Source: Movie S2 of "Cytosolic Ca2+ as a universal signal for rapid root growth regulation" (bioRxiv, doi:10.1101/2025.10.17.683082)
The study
The authors use live imaging, microfluidics and optogenetics in Arabidopsis thaliana seedling roots to study how cytosolic calcium, extracellular pH and plasma membrane potential relate to rapid growth responses to auxin and other signals.

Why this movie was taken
It follows two reporters in one root given 100 nM IAA (auxin) directly in the medium at t = 0 min. DiSBAC2(3) dye (red) reports membrane potential; brighter means more depolarised. HPTS, a ratiometric dye in the medium, reports extracellular pH as a halo beside the root; the caption says blue marks alkaline pH, although the area around the root looks grey and speckled in the two frames checked. Adding liquid can itself disturb the HPTS signal briefly. Seedlings are about 4 days old, Col-0 background; no mutant is named. Single merged panel. Frame interval, scale and time of the first frame are not given; about half of the 700 frames are repeats.

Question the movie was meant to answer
Do extracellular pH and membrane potential change after auxin is added, and if so when, where and with what time course?

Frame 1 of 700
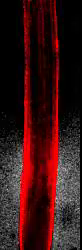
This is an Arabidopsis root whose epidermal cells balance proton pumping against ion influx. Plasma membrane H⁺-ATPases export protons, keeping the cell interior negative and the wall acidic enough to loosen under turgor. Other work shows that auxin rapidly opposes this state in roots: AUX1 imports IAA together with protons (PMC5862985), while AFB1 signalling and the calcium channel CNGC14 contribute to depolarisation, surface alkalinisation and growth inhibition within minutes (PMC10414970). Adding 100 nM IAA tests whether voltage and surface pH shift together, and where.

The root already has a longitudinal pattern. DiSBAC2(3) is strongest in the outer cell layers of the lower half and weaker in the upper half, suggesting more depolarised cells below, although unequal dye uptake could contribute. The weak interior probably reflects limited dye penetration, so it says little about stele voltage. The HPTS signal flanks the same lower stretch and fades out above; if it marks alkaline pH, the surface is more alkaline there and more acidic above. That pairing resembles the known alkaline domain of the transition and early elongation zone, with the acidic late elongation and root hair zone above it (PMC10414970). This would put the tip below the field, though no tip is visible. Whether IAA has already been added is unknown, so this is a reference point, not a confirmed resting state.

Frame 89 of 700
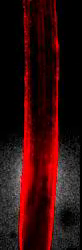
The root is keeping its membrane voltage pattern while the medium around it appears to grow more acidic, so an auxin-like response is not visible yet. DiSBAC2(3) remains strongest in the outer cells of the lower half, with no rise or spread into the cells above, which argues against a new wave of depolarisation.

The HPTS signal weakens gradually away from the root, and its upper limit retreats toward the lower end. What remains is a halo hugging the flanks beside the brightest DiSBAC2(3) zone. This strengthens the idea of a local alkaline domain, where cells probably take up more protons than they export, while the cells above probably export more than they take up. In other work, this alkaline domain depends mainly on AUX1, AFB1 and CNGC14, and H⁺-ATPase activity is not its primary cause (PMC10414970).

Auxin would be expected to do the opposite of this acidification, raising surface pH and depolarising cells. This interval is therefore probably before treatment or before the response, although dye settling or bleaching could contribute to the dimming.

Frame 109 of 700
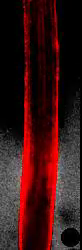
The bath has probably just been disturbed by the IAA addition, while the root itself has not yet responded. HPTS signal is nearly steady for most of the interval, then jumps abruptly at the end. It rises in the medium well away from the root and reaches much farther up one flank than the other, as a round dark body, perhaps an air bubble, appears beside the root.

Proton fluxes across epidermal membranes should change pH first at the root surface and spread outward by diffusion. A sudden, lopsided rise that partly swamps the surface halo fits incoming liquid mixing with the acidified medium better than auxin-driven alkalinisation.

DiSBAC2(3) keeps its strength and pattern in the outer cells, so no depolarisation is detectable yet. This supports the earlier inference that the preceding frames were pre-treatment. The real test is whether a surface-centred pH rise and a dye increase emerge once mixing settles.

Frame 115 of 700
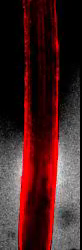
The root cells now appear to be raising the pH at their own surface, the first change that looks root-driven rather than bath-driven. HPTS brightens along both flanks into a halo that is strongest against the epidermis, beside the outer cells with the most intense DiSBAC2(3) signal, and fades outward. Mixing alone should not build a matching maximum on both sides, so net proton uptake by these cells is the likelier source. H⁺-coupled IAA entry through AUX1, together with AFB1-dependent H⁺ influx known from other work, would fit the site and speed.

The medium farther out also brightens, so mixing probably still contributes, and a touch response to the added liquid could alkalinise the surface too.

DiSBAC2(3) shows no clear matching rise or spread. The outer cells are already near display saturation, and this slowly redistributing dye may lag, so depolarisation is neither shown nor excluded. Persistence of the halo would favour auxin over a brief disturbance.

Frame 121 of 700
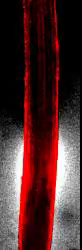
The root is now clearly alkalinising its own surface, and the response is concentrated in one zone rather than spread along the whole organ. HPTS brightens step by step on both flanks from the epidermis outward until the halo saturates the display, beside the outer cells with the strongest DiSBAC2(3). It tapers toward the lower end, while the medium beside the upper cells stays dark, so those cells probably still keep their surroundings acidic.

Meanwhile the lopsided signal along the upper flank recedes. The mixing disturbance is therefore fading as the surface halo grows, which strengthens the case for net proton uptake by these cells, probably AUX1 cotransport plus AFB1-dependent H⁺ influx, with diffusion widening the halo. A touch response remains possible until persistence is seen.

DiSBAC2(3) shows no comparable rise, so the pH change is visible before any depolarisation. That order may reflect slow dye redistribution and saturated outer cells rather than the true sequence.

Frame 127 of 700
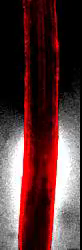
The root's alkalinising zone is still taking up protons, or exporting fewer, faster than diffusion and the bath can restore acidity. The saturated HPTS halo thickens on both flanks at every step, stays widest beside the outer cells with the strongest DiSBAC2(3), and lengthens along the epidermis in both directions. Medium farther out brightens too, by roughly a fifth to a third beside this zone, while remaining dimmer than the surface. That gradient fits alkaline fluid diffusing outward from a source at the epidermis. Continued growth of the halo weakens a brief touch response, without excluding it.

The shootward advance could mean that neighbouring cells are joining in, but diffusion from one strong source would look similar once the display saturates. Medium beside the uppermost cells stays dark, so a pH response there is not visible; those cells may still be pumping enough protons to hold it acidic.

DiSBAC2(3) is just starting to rise in those same uppermost outer cells, by a few per cent, where neither dye saturation nor the halo interferes. This may be the first sign of depolarisation, after the pH rise below was already strong. No change is resolvable in the saturated lower band.

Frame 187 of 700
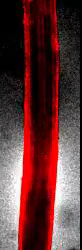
The root has passed its peak of local alkalinisation, while its outer cells now show a clear membrane response. DiSBAC2(3) climbs gradually along both flanks and its strong band thickens shootward. The proportional rise is largest in the uppermost outer cells, about 40-50%, against about a quarter midway down and less still near the already bright zone, where saturation limits the reading. This fits depolarisation well shootward of the pH source. Extra dye entry with the added liquid could contribute. The rise follows the first visible pH increase, though slow dye redistribution means the true voltage change may have come earlier.

The saturated HPTS halo holds for about half the interval, then narrows, having begun to retreat from its shootward side first. Net proton uptake there has probably slowed: depolarisation weakens the driving force for H⁺ entry, and H⁺-ATPases may be recovering.

Weaker HPTS signal meanwhile climbs along the upper flanks, farther on one side, and reaches the uppermost cells only after their DiSBAC2(3) has begun to rise. Depolarised cells exporting fewer protons could explain this, but diffusion or bath flow could too, and small pH changes may hide below the dark display floor. The halo's partial decline keeps a touch contribution possible.

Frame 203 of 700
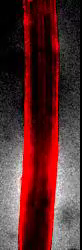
The root's surface is re-acidifying while its outer cells stay depolarised, so the two responses are now separating. The HPTS halo declines steadily on both flanks. Its saturated core shrinks to a thin rim against the epidermis, and its shootward part fades first, leaving the strongest remnant beside the lower cells. The symmetry suggests that net proton uptake has slowed and that diffusion, renewed H⁺-ATPase export, or both are clearing the alkaline layer.

DiSBAC2(3) does not fall with it. The band stays intense and looks slightly broader where the halo is retreating. Full pump recovery alone should repolarise these cells, so another current, perhaps anion efflux or Ca²⁺ entry, may be holding them depolarised. Slow dye release and display saturation could also hide early repolarisation.

In other work, root alkalinisation generally persists while auxin remains. The decline therefore suggests that a touch or addition transient contributed to the peak; a lasting plateau or second rise would better identify the auxin component.

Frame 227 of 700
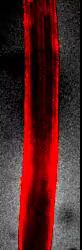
The root is losing the surface alkaline layer it built earlier, yet its outer cells show no matching repolarisation. The bright HPTS rim against the epidermis fades on both flanks and almost disappears on one, leaving a weak remnant beside the lower cells on the other. Medium farther out dims as well instead of gaining what the rim loses, so the layer is not simply spreading within the field. Protons must be arriving, from renewed H⁺-ATPase export, the surrounding bath or both, while net uptake has slowed.

The longitudinal pattern survives: medium beside the lower cells remains more alkaline than beside the upper ones. Those lower cells may therefore still take up more protons or export fewer.

DiSBAC2(3) keeps its intense, shootward-extended band. Sustained depolarisation through anion or Ca²⁺ currents would fit, but dye retention and display saturation could hide recovery. No second pH rise or clear plateau has appeared, so much of the peak could still have been an addition transient.

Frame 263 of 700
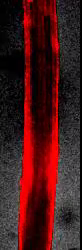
The root's alkaline surface layer has cleared: HPTS beside the lower cells has fallen back to about its level before the liquid disturbance on one flank and below it on the other. The bright rim is lost on both sides. The decline slows to about half its rate in the last third of the interval but does not level off, so protons are still reaching this surface somewhat faster than the cells remove them. Renewed H⁺-ATPase export, the surrounding bath or both could supply them. In other work, auxin acting through TMK1 activates the pump AHA2 and opposes alkalinisation (PMC10264606), but nothing here reports that step.

Medium beside the upper cells is less acidic than before the disturbance, so the lengthwise difference is weaker than at the start rather than simply restored.

DiSBAC2(3) does not follow surface pH down. It stays strong in the lower band and creeps up a few per cent more in the uppermost outer cells, to about two-thirds or more above its earlier level. Voltage and surface pH are therefore out of step, although dye retention and loading still limit that conclusion.

Loss of the rim, without an elevated surface plateau, makes an addition or touch transient a stronger explanation for the first peak. Any lasting auxin-driven alkalinisation would have to be small here or develop later.

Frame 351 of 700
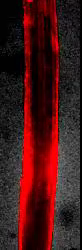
The root is re-establishing a local alkaline domain beside its lower cells after the first peak cleared. HPTS keeps dimming through roughly the first half of the interval, to below its level before the liquid disturbance, then recovers as a surface-centred brightening. It is clearest on one flank, beside the outer cells with the strongest DiSBAC2(3), and weaker on the other. Medium beside the cells just above also brightens, while medium beside the uppermost cells darkens on one flank and barely changes on the other. A rise centred on the lower epidermis suggests renewed net proton uptake there, with the uppermost cells still exporting protons.

This could be the start of a slower auxin phase, which would qualify the previous note's emphasis on a transient. So far the halo is close to its earlier resting strength, so a return to the resting pattern is equally plausible. Further growth on both flanks would favour auxin.

DiSBAC2(3) now falls by roughly a tenth in the upper and middle outer cells, the first decline since its rise, while the lower band stays high. Partial repolarisation is possible. In root hairs, IAA evokes a depolarisation that partly recovers to a prolonged depolarised plateau (PMC5862985). Bleaching or dye loss could also contribute, since the dye already dimmed slightly before the disturbance.

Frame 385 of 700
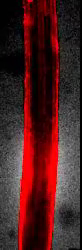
The root has entered a second phase of surface alkalinisation, with its lower cells again removing protons faster than pumps, diffusion and the bath replace them. HPTS rises gradually on both flanks into a halo strongest against the epidermis, beside the outer cells with the most intense DiSBAC2(3), and tapering toward either end. No new bath disturbance is evident. Medium beside the middle cells brightens more weakly and medium beside the uppermost cells hardly changes, so those cells probably still keep their surroundings acidic.

The two-sided growth meets the test set in the previous note. The halo is now brighter than it was before the liquid disturbance, by roughly 40-65%, so simple recovery of the resting pattern no longer explains it well. A slower auxin phase is favoured, probably sustained by H⁺-coupled IAA uptake and AFB1-dependent H⁺ influx. The first, faster peak may then have been boosted by an addition or touch response. A spontaneous pH fluctuation remains possible until the rise proves lasting.

DiSBAC2(3) stays strong in the lower band and drifts down a few per cent in most upper and middle outer cells. Renewed alkalinisation therefore brings no resolvable new depolarisation, though saturation could mask one in the brightest cells.

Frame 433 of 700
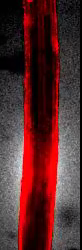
The root is sustaining its second alkalinisation, as the lower cells settle towards a new balance in which more protons are removed at their surface. HPTS rises on both flanks mainly during the first half of the interval, then strengthens only slightly on one flank and holds on the other. The maximum stays against the epidermis beside the intense DiSBAC2(3) band. This slowing suggests that net proton uptake is being increasingly matched by diffusion and H⁺ supply from pumps and the bath, rather than having stopped.

The halo is now nearly twice as bright as before the liquid disturbance and holds without a new one. A brief fluctuation or mere return to the resting state is therefore less likely, and continuing auxin action fits, probably through AUX1 cotransport and AFB1-dependent H⁺ influx. A slow drift in the whole bath is not excluded. The halo remains weaker than the first peak, consistent with an addition or touch component there.

Medium beside the middle cells keeps brightening while that beside the uppermost cells stays darker, preserving the zonal pattern. DiSBAC2(3) shows no new rise: the lower band is unchanged, and the uppermost outer cells dim a few per cent, so any voltage shift in the saturated cells is unresolved.

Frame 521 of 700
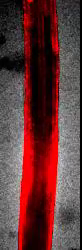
The root is losing its lengthwise pH contrast: the medium beside the upper cells is becoming more alkaline while the surface maximum beside the lower cells weakens on one flank. HPTS rises along both upper flanks throughout the interval. The lower halo first strengthens a little, then fades in the second half, clearly on one side and slightly on the other.

The upper cells have probably reduced net H⁺ export, through weaker H⁺-ATPase activity, added H⁺ influx, or both. The rise extends well into the medium but is somewhat higher against the epidermis than farther out on both flanks, which points to a contribution from the upper cells themselves. Diffusion from the lower halo or slow bath mixing could add to it, and some light scattered from the root edge could exaggerate the gradient. In other work, auxin raises root surface pH as growth is inhibited (PMC10414970), so a spreading auxin response fits. The fading core means the plateau described last time was not stable in shape.

DiSBAC2(3) shows no matching rise in the upper outer cells, where saturation is less limiting. Their largest dye rise came and partly faded before this pH change, so the two readouts are not moving together there.

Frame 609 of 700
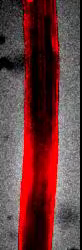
The root holds a shallow alkaline domain beside its lower cells, while the pH contrast with the upper cells keeps shrinking slowly. HPTS creeps up by a similar amount along both upper flanks, while the lower halo ends close to where it began and persists on both sides against the epidermis beside the strong DiSBAC2(3) band. The fading core reported last time has therefore steadied rather than disappeared. Part of the change is a temporary brightening of the whole field late in the interval, which is more likely a bath or optical drift than a response of one zone.

Lower cells are probably still removing protons about as fast as diffusion and H⁺-ATPases supply them. Reduced net H⁺ export by the upper cells, as expected for lasting auxin action, could explain the slow rise there, and it stays slightly stronger near the root surface than farther out. Spreading from below or bath equilibration also fits.

DiSBAC2(3) keeps its longitudinal pattern, with at most a few per cent rise in some of the uppermost outer cells and a slight fall midway down, so no clear new depolarisation is resolved. The persistent halo, brighter than before the disturbance, favours continued auxin influence without excluding bath drift.

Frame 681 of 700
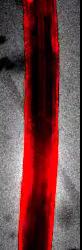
The root's lower cells slowly strengthen their surface alkaline domain, so net proton uptake there has probably risen slightly above what diffusion and H⁺-ATPases can offset. HPTS changes little at first, then brightens gradually against the epidermis beside the strong DiSBAC2(3) band, more on one flank than the other. Over this gradual phase the medium beside the upper cells dims a little, so the lengthwise contrast that had been shrinking is partly restored, making a simple spread of alkalinity up the root less likely.

In the last step the signal brightens more sharply, but along most of the root, including beside the upper cells, together with new oblique shadows in the medium. That part more probably reflects a bath or optical change than proton flux. The smaller earlier rise still favours renewed proton influx, consistent with continuing auxin action, though a spontaneous pH oscillation is possible.

DiSBAC2(3) keeps its pattern, with at most a slight further decline in the middle outer cells, so no new depolarisation resolves alongside this pH change.

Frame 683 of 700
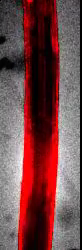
The root shows no separable cellular response in this very short interval, because HPTS brightens along the whole root rather than in one zone. The halo beside the lower cells gains about 5-8%, and the medium beside the upper and middle cells gains by a similar amount. A root-driven pH change should begin at the epidermis of the responding cells and spread outward, so this step more probably comes from the bath or the imaging than from a sudden shift in proton transport.

The oblique shadows in the medium fade almost completely, so they were a passing optical or bath disturbance rather than local acid patches. The two-sided halo remains against the epidermis beside the intense DiSBAC2(3) band, and the upper medium is still darker, so the zonal pH pattern is real even though its present brightness is exaggerated.

DiSBAC2(3) is unchanged, so the outer cells show no new depolarisation or recovery. Two neighbouring frames cannot separate a lasting auxin response from a slow pH oscillation.

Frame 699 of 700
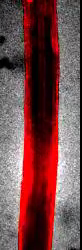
The root ends the movie with its lower cells still holding an alkaline surface domain, so net proton uptake there probably still offsets diffusion and H⁺-ATPase export. HPTS stays strongest against the epidermis on both flanks, beside the intense DiSBAC2(3) band, and the upper medium stays darker. A small further brightening early in the interval occurs along the whole root and then stops, and the grain becomes coarser in the final frame, so neither is reliable as a local pH change.

Persistence to the end fits continuing auxin action, but the earlier fading and recovery argue against one steady plateau. The surface pH record is therefore biphasic: a large early peak, possibly boosted by liquid addition, then a smaller, fluctuating alkalinisation in the same zone, with the upper medium also less acidic than at the start.

DiSBAC2(3) barely changes in this interval. Across the movie it stayed high in the lower band, but in the middle outer cells it fell back almost to its starting level and in the uppermost cells it lost only part of its rise. Transient depolarisation with partial repolarisation above would fit, as would bleaching or dye loss, so the voltage time course remains uncertain. A mock addition would be needed to isolate auxin's share.

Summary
Epidermal root cells balance H⁺-ATPase export against ion influx, which sets both membrane voltage and surface pH. The movie has no clock, so times are frame numbers. At frame 1 the root was already zoned: the lower outer cells had stronger DiSBAC2(3) signal and more alkaline medium, assuming brighter HPTS means higher pH, and the upper medium was acidic. A lopsided bath disturbance at 107–111 is probably the IAA addition. By 115 both flanks were alkalinising at the surface, saturating by 121–127 and holding until about 170. By 263 the lower surface was back near or below its starting level, with a minimum near 307. A second, weaker rise began by 351, exceeded the starting halo by 385, peaked near 467, softened by 521 and crept up again before 675; a jump at 679–687 affected the whole field and is probably bath or optical. Upper medium went from nearly black to grey. DiSBAC2(3) began to rise at about 123–129, proportionally most in the uppermost outer cells, which peaked near 260 at about 65–90% above baseline. The signal then fell almost to baseline in the middle outer cells and partly in the uppermost, while the lower band stayed high. Net proton uptake probably rose, while later loss of acidity above suggests reduced H⁺ export or bath drift.

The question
Partly. Extracellular pH changed after the probable addition: a fast, two-sided rise in the lower zone (113–127), complete decline (about 170–307), then a smaller, fluctuating rise above the starting level (from 351), while the upper medium gradually lost its acidity (from about 160, mainly 433–585). The DiSBAC2(3) signal also changed, consistent with depolarisation: it rose gradually from about 123–129 to a peak near 260, then declined in the upper and middle cells but not the lower band. Visible alkalinisation preceded the dye rise by roughly 10–15 frames, and the dye rise was resolved in unsaturated upper cells. Slow dye redistribution means the true voltage change could still have come earlier. Another auxin-treated root in the study (Movie S1, which has a clock) also shows a surface pH burst, peaking about 30–40 s after addition and partly decaying, with slow alkalinisation above, so these features recur. Neither movie is a mock treatment, so auxin's share remains unresolved.

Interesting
1. Surface pH rose, fell to or below its starting level and rose again in one zone. An addition transient may precede slower auxin action, TMK1-activated AHA2 pumping may oppose H⁺ influx in between (PMC10264606), or proton transport may oscillate. The sequence is clear, the cause uncertain. Mock additions, smooth microfluidic IAA delivery, and *aux1*, *afb1* and *tmk1* mutants would separate these.

2. DiSBAC2(3) kept rising in the upper cells while the first halo collapsed, then declined as the second halo formed. In root hairs, IAA above 50 nM evokes a transient depolarisation that settles to a prolonged plateau (PMC5862985), so Ca²⁺ and anion currents might shape voltage independently of surface pH. Bleaching, dye loading and saturation could mimic part of this; confidence is low to moderate. Microelectrode recordings in both zones with IAA and mock additions, alongside *cngc14* roots and anion-channel blockers, would test it.

3. The strongest halos repeatedly formed beside the same bright DiSBAC2(3) stretch, whereas the largest proportional dye rise was far shootward, where the medium was still dark. Local AUX1, AFB1 and CNGC14 activity might fix the influx site, while depolarisation spreads or arises separately above, with acidity lost there later. The fixed site is fairly certain; the upper pH response could be diffusion or bath drift. H⁺-selective microelectrode flux scans along the root, with transporter reporters and mutants, would test this.

